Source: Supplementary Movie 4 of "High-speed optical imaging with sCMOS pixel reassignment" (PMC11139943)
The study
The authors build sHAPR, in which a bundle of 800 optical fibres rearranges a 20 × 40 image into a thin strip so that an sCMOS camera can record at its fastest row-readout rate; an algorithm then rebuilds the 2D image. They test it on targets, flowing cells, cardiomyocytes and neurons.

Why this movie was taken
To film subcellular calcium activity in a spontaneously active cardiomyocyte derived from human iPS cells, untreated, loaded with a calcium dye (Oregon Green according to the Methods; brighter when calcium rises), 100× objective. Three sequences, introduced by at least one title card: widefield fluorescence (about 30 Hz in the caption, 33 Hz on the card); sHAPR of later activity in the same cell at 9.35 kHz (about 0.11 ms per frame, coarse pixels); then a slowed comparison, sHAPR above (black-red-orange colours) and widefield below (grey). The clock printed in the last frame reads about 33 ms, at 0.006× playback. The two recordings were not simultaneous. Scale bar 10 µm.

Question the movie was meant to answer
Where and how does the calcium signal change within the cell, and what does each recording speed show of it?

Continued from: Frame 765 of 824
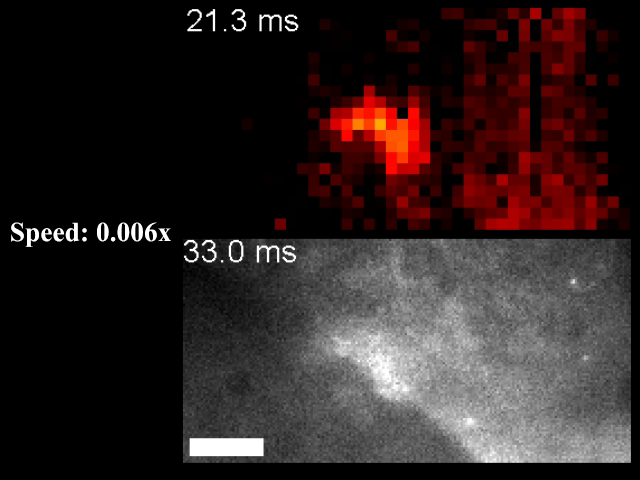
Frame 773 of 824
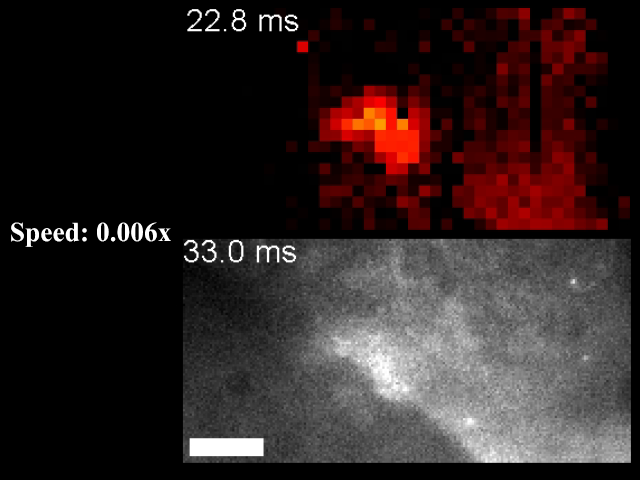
The cardiomyocyte's margin release pauses in most of the focus between 21.3 and 22.8 ms but keeps spreading toward the tapering tip. Total signal barely changes: the half away from the tip softens slightly while the tapering end gains about a quarter. Oregon Green probably unbinds calcium over several milliseconds, so a loss this quick is more likely detection noise than ryanodine receptor clusters closing. The gain at the tip continues the rise that began a few milliseconds earlier, so it is probably real recruitment of clusters there.

The inward border holds the small gain it made before, without clear further advance.

At the second site, weak signal fills in a little nearest the margin, but the change is no larger than its flicker, so it is not evidence of release. Widefield still holds the same exposure.

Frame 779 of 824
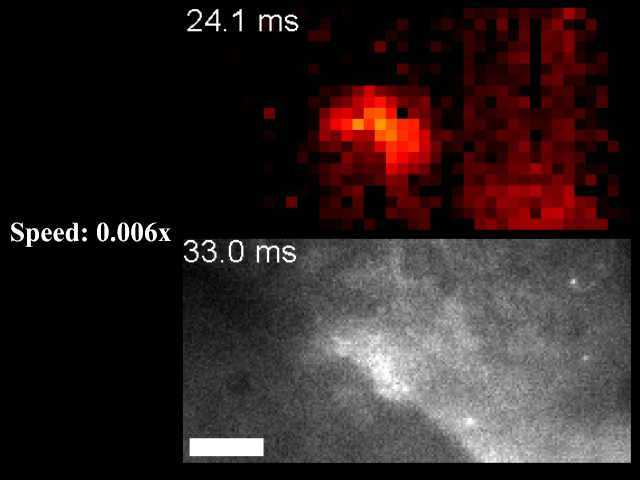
The cardiomyocyte resumes a calcium gain across most of the margin focus rim, so the pause at 22.8 ms was probably mostly noise. Between 22.8 and 24.1 ms calcium-bound dye rises again at the tapering end and at the rim beyond the far half, while mid-focus stays level apart from flicker. The strongest signal forms a nearly continuous ridge with dimmer ends that are catching up. Ryanodine receptor clusters at both ends are probably being recruited by those already active.

The inward border strengthens as well, about 1.5–3 µm from the ridge. Compared with the first samples its signal has roughly quadrupled, so release does seem to be edging into the cell. Diffusion would probably carry calcium only about half a micrometre in 1.3 ms, but it could contribute over the preceding 20 ms.

The second site recedes slightly on the side facing the focus and develops no release. Coupling between the regions remains unseen here, and widefield still holds one exposure.

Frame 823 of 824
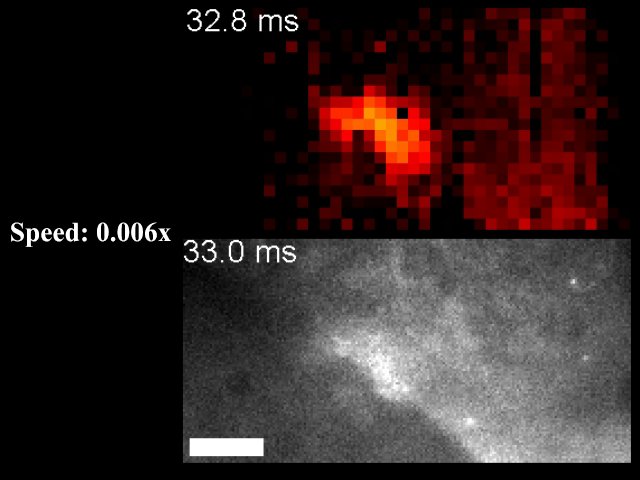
The cardiomyocyte's release completes a slow outward spread from the margin focus within this one widefield interval. Between 24.1 and 32.8 ms calcium-bound dye rises at the tapering end by nearly half and at the rim beyond the far half by a similar fraction, while the centre gains about a tenth. The very brightest points, at about 29.6–31.2 ms, soon even out, so they are probably noise. The inward border holds its earlier gain without advancing further.

Across the full 33 ms the lit territory more than doubles, extending about 3 µm at each end and 1.5–3 µm inward. Signal at the margins of the focus starts later than at its centre: the far side at about 6–12 ms and the tapering tip at about 17–26 ms. The front covers its distance at roughly 100–150 µm/s once moving, in line with the earlier waves. Ryanodine receptor clusters are therefore probably igniting their neighbours, unevenly and with pauses, while the centre keeps loading. The second site shows no sustained rise.

sHAPR thus resolves the order of spread inside an interval that widefield records as one step, whereas widefield surveys finer anatomy and the wider spread.

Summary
This iPS-derived cardiomyocyte releases calcium rhythmically from one stretch of its margin, with no obvious whole-cell transient. In widefield the zone fires eight times, beginning 0.33–0.44 s apart (mean 0.41 s). Each release grows from one or two foci into a wave covering 20–30 µm of edge and about 13 µm across, at roughly 150–190 µm/s along the edge, then falls over about 200 ms. Between waves, foci 3–5 µm wide sometimes light briefly and fail to spread. Two other sites, one farther along the edge and one more than 30 µm away, fire on their own schedules. In cardiomyocytes generally, ryanodine receptors release stored calcium, and SERCA and the sodium-calcium exchanger clear it. Those steps probably operate here, but the movie does not identify the channels or pumps.

In the later sHAPR recording the same zone is active at the start and ignites again near 0.45, 0.85, 1.21, 1.60, 2.12 and 2.55 s, while the dye probably bleaches. A focus at 1.91 s fails to spread, and the next release is late. In the slowed comparison, a 10 µm focus brightens and spreads about 3 µm at each end within 33 ms.

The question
The movie answers this well for place and partly for mechanism. Calcium changes mainly in the margin zone (frames 101–297, 391–569), with separate, smaller sites elsewhere. Widefield shows finer anatomy, brief foci, later spread and recovery, but a release's growth from 10 to 20 µm appears as one step (frames 741–743). sHAPR shows order inside such an interval: the centre first, the far side after about 6–12 ms, the tapering tip after about 17–26 ms (frames 659–823). Single-sample flicker limits finer claims. The two panels show different releases, so they cannot be matched moment by moment. The large releases exceed single sparks. The brief foci are spark-like, but wider than the 2.3 µm average in these cells [PMC3567046], and may be blurred sparks or several clusters together.

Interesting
1. The zone keeps a rhythm near 0.4 s, yet the distant sites do not share it. A local store-refilling clock or regular triggering of a responsive region could set it; in such cells local releases and membrane activity can be coupled [PMC13466060]. Moderate confidence. A voltage dye, with SERCA slowed by a low drug dose, would separate these.

2. Some foci ignite the zone and others fail. The failure at 1.91 s precedes a long 0.53 s gap, suggesting that nearby clusters or store must recover first. Low to moderate confidence. Measuring store calcium at the focus before successes and failures would test this.

3. Waves stop at similar borders each time. Receptor clusters may become sparse there, or the zone may be a neighbouring cell's thin process, making its "local" release a whole-cell event. Low to moderate confidence. A membrane dye, then ryanodine receptor staining, would distinguish these. The second site often fires before the zone, which argues against simple delayed coupling; caged calcium released at the margin would test it.

